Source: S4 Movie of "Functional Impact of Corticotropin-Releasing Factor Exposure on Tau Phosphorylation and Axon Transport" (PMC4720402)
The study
The authors treat cultured hippocampal neurons from C57BL/6J mouse embryos (E18.5) with the stress peptide CRF, for a short (0.5 h) or longer (2 h) time, and examine tau phosphorylation and the transport of cargoes along axons. Axons are separated from cell bodies in microfluidic chambers.

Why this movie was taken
It is the treated half of a pair on mitochondria; S3 Movie is the vehicle control. Neurons received CRF for 2 h (10 µM in the transport experiments). Mitochondria are labelled with Mitotracker and filmed live in distal axons by epifluorescence with a 100x oil objective at 37°C, 1 frame per second for 60 s. Single panel. Colour runs from dark purple to orange-yellow, apparently a false-colour scale of brightness (not explained in the paper). The printed clock runs from 00:00 to 00:59, read as minutes:seconds; some file frames are duplicates. Scale bar 10 µm. Which end faces the cell body is not marked.

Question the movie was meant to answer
How do mitochondria move along the axon after 2 h of CRF, in which direction, how far and how fast, and which stay still?

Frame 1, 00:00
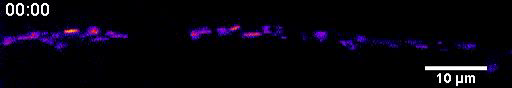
These are mitochondria inside distal hippocampal axons, far from their cell bodies, after 2 h of CRF. Mitochondria supply ATP and buffer calcium locally, and the axon positions them along its microtubules. In neurons generally, kinesin-1, coupled through Miro and TRAK adaptors, carries them toward the axon tip and dynein carries them back toward the soma, while anchors such as syntaphilin hold many in place, so a large share is normally stationary. CRF receptor signalling can activate kinases that phosphorylate tau, a microtubule-binding protein; that could alter the tracks or motor engagement, and the movie tests whether mitochondrial traffic changes.

At this moment the mitochondria are unevenly distributed. Short rods and dots about 1–3 µm long crowd into two groups separated by roughly 10 µm without detectable Mitotracker, and beyond them the label becomes fainter and sparser. In the crowded stretch some mitochondria lie side by side at slightly different levels, so this may be a small bundle of axons rather than one. Stronger signal could mean denser, overlapping or more polarised mitochondria, or simply better focus. A single frame cannot separate anchored from moving organelles, and without a marked soma end, any movement cannot yet be called anterograde or retrograde.

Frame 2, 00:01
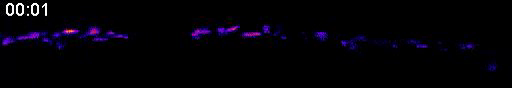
The mitochondria essentially hold their places over this second. Those in both crowded groups keep the same order and spacing, and none has entered the stretch between them that lacks detectable Mitotracker. In other neurons, a mitochondrion on a motor run typically covers roughly 0.3–1 µm per second, so a fast one could already show a shift, while a slow or pausing one could not. The stillness therefore fits anchored or paused organelles, but one second cannot tell these apart or reveal an effect of CRF.

The fainter mitochondria in the sparse stretch look dimmer, but they remain at about the same positions. Because the dimming is broad and close to the detection limit, it is more likely a signal or focus fluctuation than mitochondria leaving or losing membrane potential.

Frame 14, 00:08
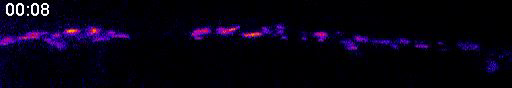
Most mitochondria stay parked over these seven seconds. The brightest rods in both crowded groups keep their position and order, which makes anchoring or a long pause more likely than slow travel, although seven seconds still cannot separate those two.

One small mitochondrion probably did move. In a clump at the near end of the sparse stretch it shifts about 1 µm away from the second group between 00:01 and 00:02, then keeps close to its new place. One quick step followed by rest would suit a brief motor engagement. At the outer edge of the second group, a small mitochondrion fades while signal rises about 1.7 µm farther out from about 00:04 to 00:07. By 00:08 two spots lie about where they did at 00:00, so this is no net run: either a short excursion and return or a change of focus.

The mitochondria and background brighten together at 00:08, so this is an imaging change rather than a membrane-potential rise. The extra signal shows more mitochondria in the sparse stretch, so its earlier emptiness was partly a detection limit. The gap between the groups stays nearly unlabelled, supporting a real local lack of mitochondria.

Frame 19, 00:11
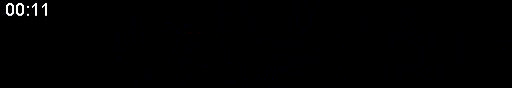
The mitochondria stay parked through 00:10, and what follows is a gap in the recording rather than an event in the axon. In both crowded groups the rods keep their order and spacing. The small mitochondria at the edge of the second group hold their places too, although at 00:10 a very faint signal begins to show just beyond them, too weak yet to call a departure. None enters the gap between the groups.

In the sparse stretch, one faint clump redistributes by 00:09, with a small dot separating from it by roughly 2 µm. This could be a brief motor-driven step, but a focus change in overlapping organelles would look similar.

At 00:11 all Mitotracker signal and background vanish together within a second. Membrane-potential collapse would be unlikely to erase every mitochondrion and the background haze simultaneously, so lost illumination or a blank exposure is far more probable. This frame says nothing about transport or about CRF.

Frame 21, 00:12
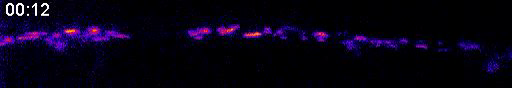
The mitochondria were there all along: one second after the blank frame, the Mitotracker-labelled rods are back in two crowded groups, with the sparser stretch beyond. This supports the earlier reading of lost illumination or a blank exposure. Had membrane potential really collapsed, the organelles would hardly repolarise and take up dye again within a second, all together and in the same arrangement.

The bright rods keep their order on both sides of the gap, so most of this population has now stayed parked for about 12 s. At roughly 0.5 µm per second, a continuously moving mitochondrion would have covered about 6 µm, so these are anchored or in long pauses.

One small mitochondrion may be setting out. At the outer edge of the second group, the faint signal of 00:10 is now a thin streak reaching 2–3 µm toward the sparse stretch, as if a motor were drawing an organelle out or the exposure blurred its motion. The gap between the groups still contains no clear mitochondrion. In other axons most mitochondria are also stationary, so the stillness cannot be credited to CRF without the vehicle movie.

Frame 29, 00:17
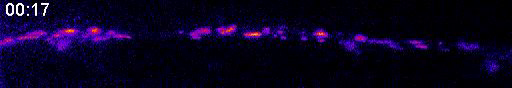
Three small mitochondria seem to move while most of the population stays parked. The thin streak that left the outer edge of the second group gathers by 00:14 into a compact spot clear of the group. It hardly advances by 00:15, moves about 1.5 µm on at 00:16 and at 00:17 is lost against the next bright parked mitochondrion. This stop-and-go outward progress suggests motor transport, though the organelle is faint.

In the sparse stretch, a small rod holds still until about 00:14, then glides the same way and by 00:17 lies against a stationary neighbour. It covers roughly 2 µm in 3 s, about 0.7 µm per second, which also suits a motor-driven run.

At the gap-facing edge of the second group, a faint mitochondrion bulges out from 00:13 and by 00:16 separates, about 1 µm into the formerly unlabelled gap, then stops. It suggests the gap is not a barrier. Axonal microtubules generally point plus-end outward, so opposite movements would probably mean kinesin and dynein both still work after CRF, provided the bundled axons share one orientation. Background brightens too at 00:17, so the stronger signal there is not evidence of greater polarisation.

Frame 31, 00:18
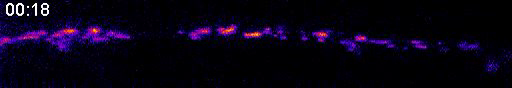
Most mitochondria remain parked, including the large rods in both groups, so another second adds to the case for anchoring or long pauses. The small mitochondrion in the gap also stays where it had stopped about 1 µm out. Its persistence as the background dims makes it more likely to be a real organelle, now paused, than noise.

The small mitochondrion that left the second group is probably passing the bright parked one it met at 00:17: new signal now projects from that organelle's far side, where there was none a second earlier.

In the sparse stretch, what looked like one long, drawn-out mitochondrion now resolves into a rod and a small dot, with a second faint dot roughly 1 µm beyond the former end. One small mitochondrion may have run on past its neighbour. However, the image also sharpens at 00:18, so organelles already lying there may simply have become distinguishable. Splitting by fission cannot be inferred from this separation, and the overall dimming is not evidence of depolarisation.

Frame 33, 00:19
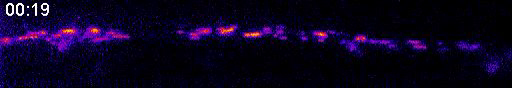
The small mitochondrion that left the second group now shows as a distinct spot just beyond the bright parked one it has probably passed, so its outward run continues. Most others remain parked for another second: the large rods in both groups keep their order and spacing, and the small mitochondrion that stepped into the gap is still paused about 1 µm out, resting between steps or newly docked.

Farther along the sparse stretch, the faint dot that had appeared beyond the rod is no longer distinguishable, and the rod and its neighbouring dot merge again into one streak. The dot could have run about 1 µm to the next stationary mitochondrion, which is within reach of a fast motor-driven run. However, this part of the axon also looks less sharp, so loss in blur is at least as likely, and the merging is not evidence of fusion.

The first group stands out more strongly as the background haze also rises, so this does not indicate greater membrane potential or newly arrived mitochondria.

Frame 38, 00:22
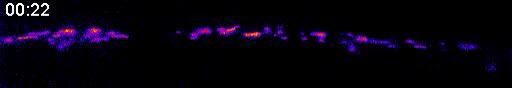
The small mitochondrion that left the second group keeps running through the sparse stretch. At 00:19 it lies just beyond a bright stationary mitochondrion, then moves farther out at 00:20, 00:21 and 00:22, until it nearly reaches the next bright one. It covers roughly 3 µm in 3 s, about 1 µm per second. Its steady one-way progress past parked neighbours favours motor transport over diffusion or drift. So after 2 h of CRF at least some mitochondria can still run at a normal motor speed, though the motor stays unknown without a soma direction.

Farther out, the small rod that had glided up to its neighbour by 00:17 slides back about 1 µm by 00:22. One organelle reversing like this suggests that it can engage motors of both directions, although overlap with the neighbour blurs the track.

The mitochondrion in the gap starts to creep again, about 0.4 µm farther from the second group. At the outer end of the first group, one shifts about 0.5 µm by 00:20, close to the blur. The large rods stay put. Signal and haze fall together at 00:22, so the dimming does not show depolarisation.

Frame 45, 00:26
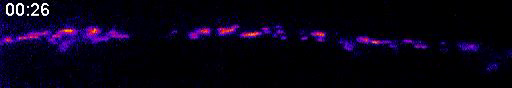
The small mitochondrion that was running through the sparse stretch probably passes its parked neighbour and keeps going. The neighbour broadens on the approach side at 00:23, forms one compact, brighter spot at 00:24 as the two overlap, and brightens on its far side at 00:25. By 00:26 a distinct spot lies beyond it, while a rod remains in the original place. Linking these positions gives roughly 4 µm in 4 s, about 1 µm per second, matching the earlier speed. The brightening would then be summed signal, not polarisation or fusion, although a handover between two similar organelles cannot be excluded. A parked mitochondrion evidently need not block traffic, whether both share an axon or lie in adjacent ones.

The faint mitochondrion in the gap edges about 0.5–0.7 µm farther from the second group, mostly by 00:23, then nearly stops. This fits intermittent motor engagement and makes permanent docking less likely. The large rods stay parked, so after 2 h of CRF fast running and prolonged rest coexist.

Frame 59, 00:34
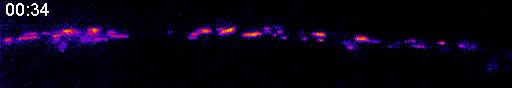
One small mitochondrion probably keeps running through the sparse stretch, extending the earlier run by roughly 10 µm in 8 s. It stands apart from its parked neighbour by 00:27, overlaps three faint stationary mitochondria in turn at 00:29, 00:30 and 00:31, each brightening only as it passes, then emerges and by 00:34 lies as a bright spot well beyond them. The ordered sequence favours one travelling organelle over separate flickers, and makes the handover I allowed for at 00:26 less likely. Its mean speed of about 1.3 µm per second is at the brisk end for motor transport, with uneven steps and little progress around 00:31–00:32.

Two organelles move slowly the opposite way. The long dim rod reaching outward from the bright parked mitochondrion draws its far end back about 1 µm from 00:30, so it is either shortening or sliding over its bright neighbour. The faint mitochondrion in the gap creeps only about 0.7 µm, perhaps through weak motor engagement. The large rods in the groups stay parked. So 2 h of CRF has not abolished long-range transport here, but whether fewer mitochondria move requires the vehicle movie.

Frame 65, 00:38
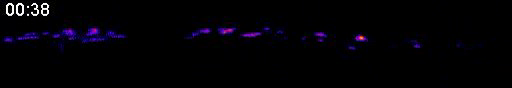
The travelling mitochondrion probably completes another stretch of its run in the sparse region. At 00:34 it is a distinct spot, at 00:35 a short streak reaching toward the next clump, and at 00:36 that clump brightens as if the two overlap, while a faint organelle remains at the old position. This gives about 3 µm in 2 s, roughly 1.5 µm per second, fast but within reach of motors. At 00:37 the clump draws out on its far side, so the runner may be continuing, but at 00:38 it is too dim to follow.

Meanwhile the long dim rod beyond the second group keeps drawing back toward its bright neighbour, losing almost 1 µm more by 00:37, and at 00:38 no tail is detectable. The neighbour becomes brighter and more compact while the two together hold about the same signal through 00:37. So Mitotracker-labelled material is probably gathering there, through shortening of one mitochondrion or one sliding over another; no rise in membrane potential is needed.

The large rods stay parked. At 00:38 most other signal and the haze fade together, which points to imaging or display, not depolarisation, and leaves this compact mitochondrion standing out.

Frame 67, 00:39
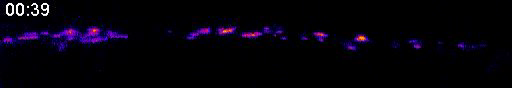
The mitochondria are still in place with their Mitotracker signal restored, which supports reading the fade at 00:38 as an imaging or display effect. A real loss of membrane potential would be unlikely to reverse this fast in both groups and the sparse stretch, with the haze returning too. The large rods reappear in the same order and spacing, so they remain anchored or in long pauses.

The faint mitochondrion in the gap is detectable again, still between the groups and nearer the second, so it had dropped below detection rather than left.

The long dim rod beside the bright parked mitochondrion does not come back, even though faint organelles on either side of it do. That makes its withdrawal real rather than lost in the dim frame: over about 9 s it drew back nearly 3 µm, roughly 0.3 µm per second, into what is now one compact bright mitochondrion. Shortening and sliding over a neighbour remain equally possible.

Farther out, a faint dot lies between two dim clumps. It could be the runner, but the dim frame before it hides its path, so returning signal from a resting organelle is equally plausible and I would not assign it a speed.

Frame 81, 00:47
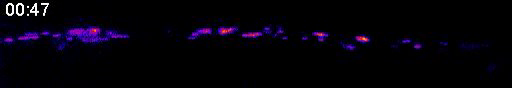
Several mitochondria make short, slow moves while the other large rods stay parked. In the first group, a compact mitochondrion starts to spread toward the second group by 00:42 and becomes a longer, dimmer rod, its centre shifting about 1 µm by 00:46, while a small dot remains behind, distinct from 00:43. Probably one of two overlapping organelles slid off the other, or motors stretched a bunched one. Fission cannot be excluded, but the lower peak needs no depolarisation, because the same signal is now spread out.

In the sparse stretch, a small mitochondrion holds beside its parked neighbour until 00:44, then by 00:46 steps about 1 µm back toward the second group, opposite to the earlier runner. Farther out, a faint dot probably creeps about 2–3 µm the same way over 8 s, though dimness weakens that track. Traffic in both directions therefore persists after 2 h of CRF, but which motor serves which direction remains unknown.

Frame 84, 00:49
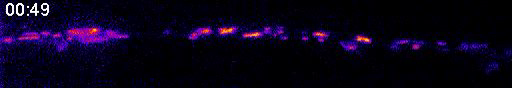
Nearly all the mitochondria stay parked over these two seconds. The large rods in both groups keep their order and spacing, and the mitochondrion that spread out in the first group neither retracts nor goes further, so its slow move has probably ended or paused. The mitochondrion in the gap becomes easier to see but does not advance, consistent with the long rests between its small steps.

The one possible movement is in the outer sparse stretch, where a faint small mitochondrion shifts about 0.5 µm back toward the second group by 00:48 and then holds. This would fit a brief motor-driven step, but it is close to the blur, and I would not count it as a run.

Mitotracker signal and haze rise together, so the brightening does not show greater membrane potential. It does reveal dim mitochondria along the far stretch and beside the main line, probably out of focus or in neighbouring axons, rather than new arrivals.

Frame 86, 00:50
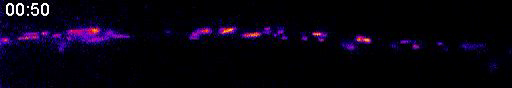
The mitochondria make no clear moves over this second. The large rods in both groups keep their order and spacing, and the one that spread out in the first group holds its new shape, so its slow move still looks finished or paused. The faint mitochondrion in the gap also rests in place. A run at the earlier runner's speed of about 1 µm per second should have been noticeable among the well-separated organelles of the sparse stretch, yet none appears, so any motors engaged here are stalled or stepping too slowly to resolve.

The haze falls and outlines sharpen, so the small mitochondria at the outer edge of the second group separate more clearly; this is better resolution rather than fission. The dim organelles at the far end fade with the haze but stay where they were, which argues against departure or depolarisation. One quiet second fits the intermittent traffic seen so far and says nothing new about CRF.

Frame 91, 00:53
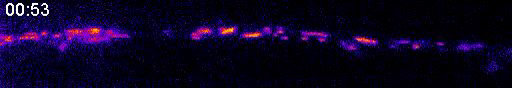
Three mitochondria make short moves or change shape while most of the others stay parked. Between the second group and the outer sparse stretch, a compact mitochondrion spreads toward the second group from 00:51. By 00:52 it forms a dimmer rod reaching about 1.5–2 µm farther back, and it holds that shape. Motors may be stretching it, or a small organelle that overlapped it may have slid off; the lower peak fits spread-out signal without depolarisation.

At the outer end of the first group, where the axons leave the field, a small mitochondrion edges about 0.5 µm inward by 00:52 as signal appears behind it, probably another mitochondrion or a trailing part entering the field. At 00:53 the next large rod outward lengthens about 1 µm away from the second group, though haze also rises, so this single step is less secure.

The mitochondrion in the gap rests. Short opposing movements thus resume after the quiet second, consistent with intermittent motor engagement, but motor identity and any CRF effect remain unresolved.

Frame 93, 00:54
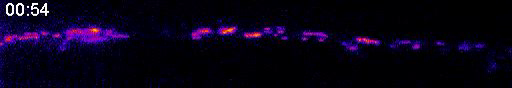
The mitochondria mostly rest during this second. The rods in both groups keep their order and spacing, and any shifts are about 0.3 µm or less, too close to the blur to count as transport.

The large rod beyond the second group keeps the outward extension seen at 00:53 even though the haze has now fallen. That makes a real stretch or short step more likely than added haze, perhaps from motors pulling one end. The compact mitochondrion that spread beside it also holds its dimmer, elongated form, so that move has paused.

At the far end of the sparse stretch, one faint patch now resolves into two small mitochondria. Because the background dropped at the same moment, they were probably neighbours all along, and this is not evidence of fission. The mitochondrion in the gap fades almost to the detection limit with everything else, so it has more likely dimmed out of view than left. None of this reveals a motor direction or an effect of CRF.

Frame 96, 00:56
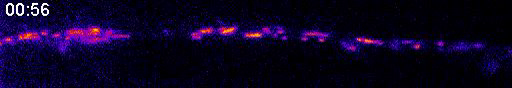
A small mitochondrion probably makes a fast run into the first group, the clearest movement near its outer end so far. At 00:54 a bright spot sits outside a long parked rod. By 00:55 the spot has dimmed, signal bridges the space, and the rod's near end brightens. By 00:56 the bridge has cleared and the bright part lies farther along the rod. This ordered sequence suggests one of two overlapping organelles left while the other stayed, covering about 2–3 µm in 2 s, or 1–1.5 µm per second. That suits motors and matches the earlier long runner in speed and direction along the bundle. Haze rises at 00:56, so the last step is less secure, and the brightening needs neither fusion nor polarisation.

Beyond the second group, the large rod creeps perhaps another 0.5 µm outward at one end, fitting a slow stretch. The mitochondrion in the gap is detectable again at its old place, confirming that it had dimmed rather than left. Most others stay parked.

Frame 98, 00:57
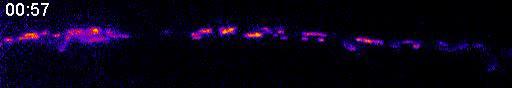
The mitochondrion that probably ran into the first group seems to slow once it overlaps the long parked rod. The rod's brightest part lies only about 0.5 µm farther inward than at 00:56, and its near end thins to a faint spot. With the haze now lower, that inward shift persists, so the entry looks somewhat more secure. The runner is probably slowing or pausing, but overlap hides its exact position and nothing has emerged on the far side.

In the outer sparse stretch, one small mitochondrion dims more than its parked neighbour, with a faint streak just beyond it. It may have begun to move outward, but the image also sharpens here: at the far end a diffuse patch tightens into a small spot. A focus change is therefore at least as likely, and depolarisation cannot be inferred.

The large rod beyond the second group goes no further, and the mitochondrion in the gap rests. Most of the population stays parked, as throughout the movie.

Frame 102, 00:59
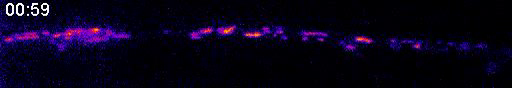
The mitochondrion that ran into the first group may have passed its parked neighbour, but its last step is insecure. The rod's bright part advances only about 0.5 µm by 00:58, continuing the slow pace, while signal reaches inward to the next small spot. By 00:59 the rod is uniformly dimmer, while a spot farther in and the edge of the crowded cluster are brighter. If one organelle did all this it jumped about 3 µm in a second, faster than any other run here, so two organelles or overlap may be involved. The dimming fits departure of an overlapping organelle rather than depolarisation.

In the outer sparse stretch, the small mitochondrion that seemed to stir at 00:57 does move: a spot lies about 1 µm outward at 00:58 and almost 2 µm by 00:59, leaving a faint neighbour behind.

Beyond the second group, the large rod abruptly loses nearly 2 µm of its outer end at 00:59. It may have drawn back, as the dim rod there did by 00:39, or a small mitochondrion slid off outward, where signal rises; fission remains possible.

The mitochondrion in the gap and most others stay parked. Fast runs, slow steps and long rests coexist after 2 h of CRF; only a soma-oriented comparison with vehicle could show whether CRF changed their balance.

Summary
Distal axons position mitochondria with motors that run along microtubules and anchors that hold organelles in place; in neurons generally, kinesin-1 drives outward transport and dynein inward. Here, after 2 h of CRF, most Mitotracker-labelled mitochondria stayed parked for the whole minute, in two crowded groups, with sparser ones beyond. A few small ones moved. One probably left the second group at about 00:12 and covered roughly 25 µm by 00:36, about 1.2 µm per second from 00:14, briefly brightening parked neighbours as it overlapped them. Another ran about 2 µm outward in the sparse stretch (00:14–00:17), then slid back about 1 µm. A third ran into the first group (00:54–00:56), then slowed. Others moved slowly: one stepped into the gap by 00:16 and crept on, a long dim rod drew back nearly 3 µm into a compact bright neighbour (00:30–00:39), and two compact organelles spread into longer rods (00:42–00:46, 00:51–00:52). Blanking at 00:11 and dimming at 00:38 reversed within a second, arguing against depolarisation. Motors therefore remain active, while anchoring or long pauses dominate.

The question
Partly. Most mitochondria, including most large bright rods, stay still (compare 00:00, 00:17, 00:34, 00:50 and 00:59). The few likely runners cover about 2–25 µm at roughly 0.6–1.5 µm per second, all from the first group's side toward the sparse end (00:12–00:36, 00:14–00:17, 00:54–00:56, 00:57–00:59). Opposite movements are shorter and mostly slower: the rod drawing back moves nearly 3 µm at about 0.3 µm per second, the creeper in the gap about 2–3 µm between 00:17 and 00:59, and small sparse-stretch mitochondria about 1 µm (00:19–00:22, 00:44–00:46). Overlap and missing signal make some tracks uncertain. In the vehicle movie most mitochondria also stay parked, and one runs about 13 µm and then 10 µm at roughly 1 µm per second with a pause of about 4 s between, so this pair shows no obvious loss of fast running after CRF. Without a soma end, anterograde and retrograde cannot be assigned, and one movie per condition cannot show an effect of CRF.

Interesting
First, fast runs share one direction, while opposite movements are short and mostly slow, and one small mitochondrion appears to do both. This could reflect different motor engagement or regulation in the two directions. Confidence is low, with so few tracks; kymographs from soma-oriented chambers, with vehicle controls, would test it.

Second, the long runner seems to pass several parked mitochondria without lasting delay (00:17–00:36). Parked organelles may leave tracks free, or the runner may use a neighbouring axon. I am moderately sure of passage, but not of a shared axon; sparse photoactivation of mitochondria with an axon-filling label would separate these.

Third, parked does not mean rigid: beyond the second group, a dim rod draws back as its bright neighbour gains about the signal it loses (00:30–00:37), and signal then extends outward again until 00:58. One mitochondrion may be shortening and stretching under opposing pulls, or two may be sliding over each other. I am fairly sure of the changes, not of the number of organelles; sparse photoactivation, or a matrix label with a fusion assay, would tell.

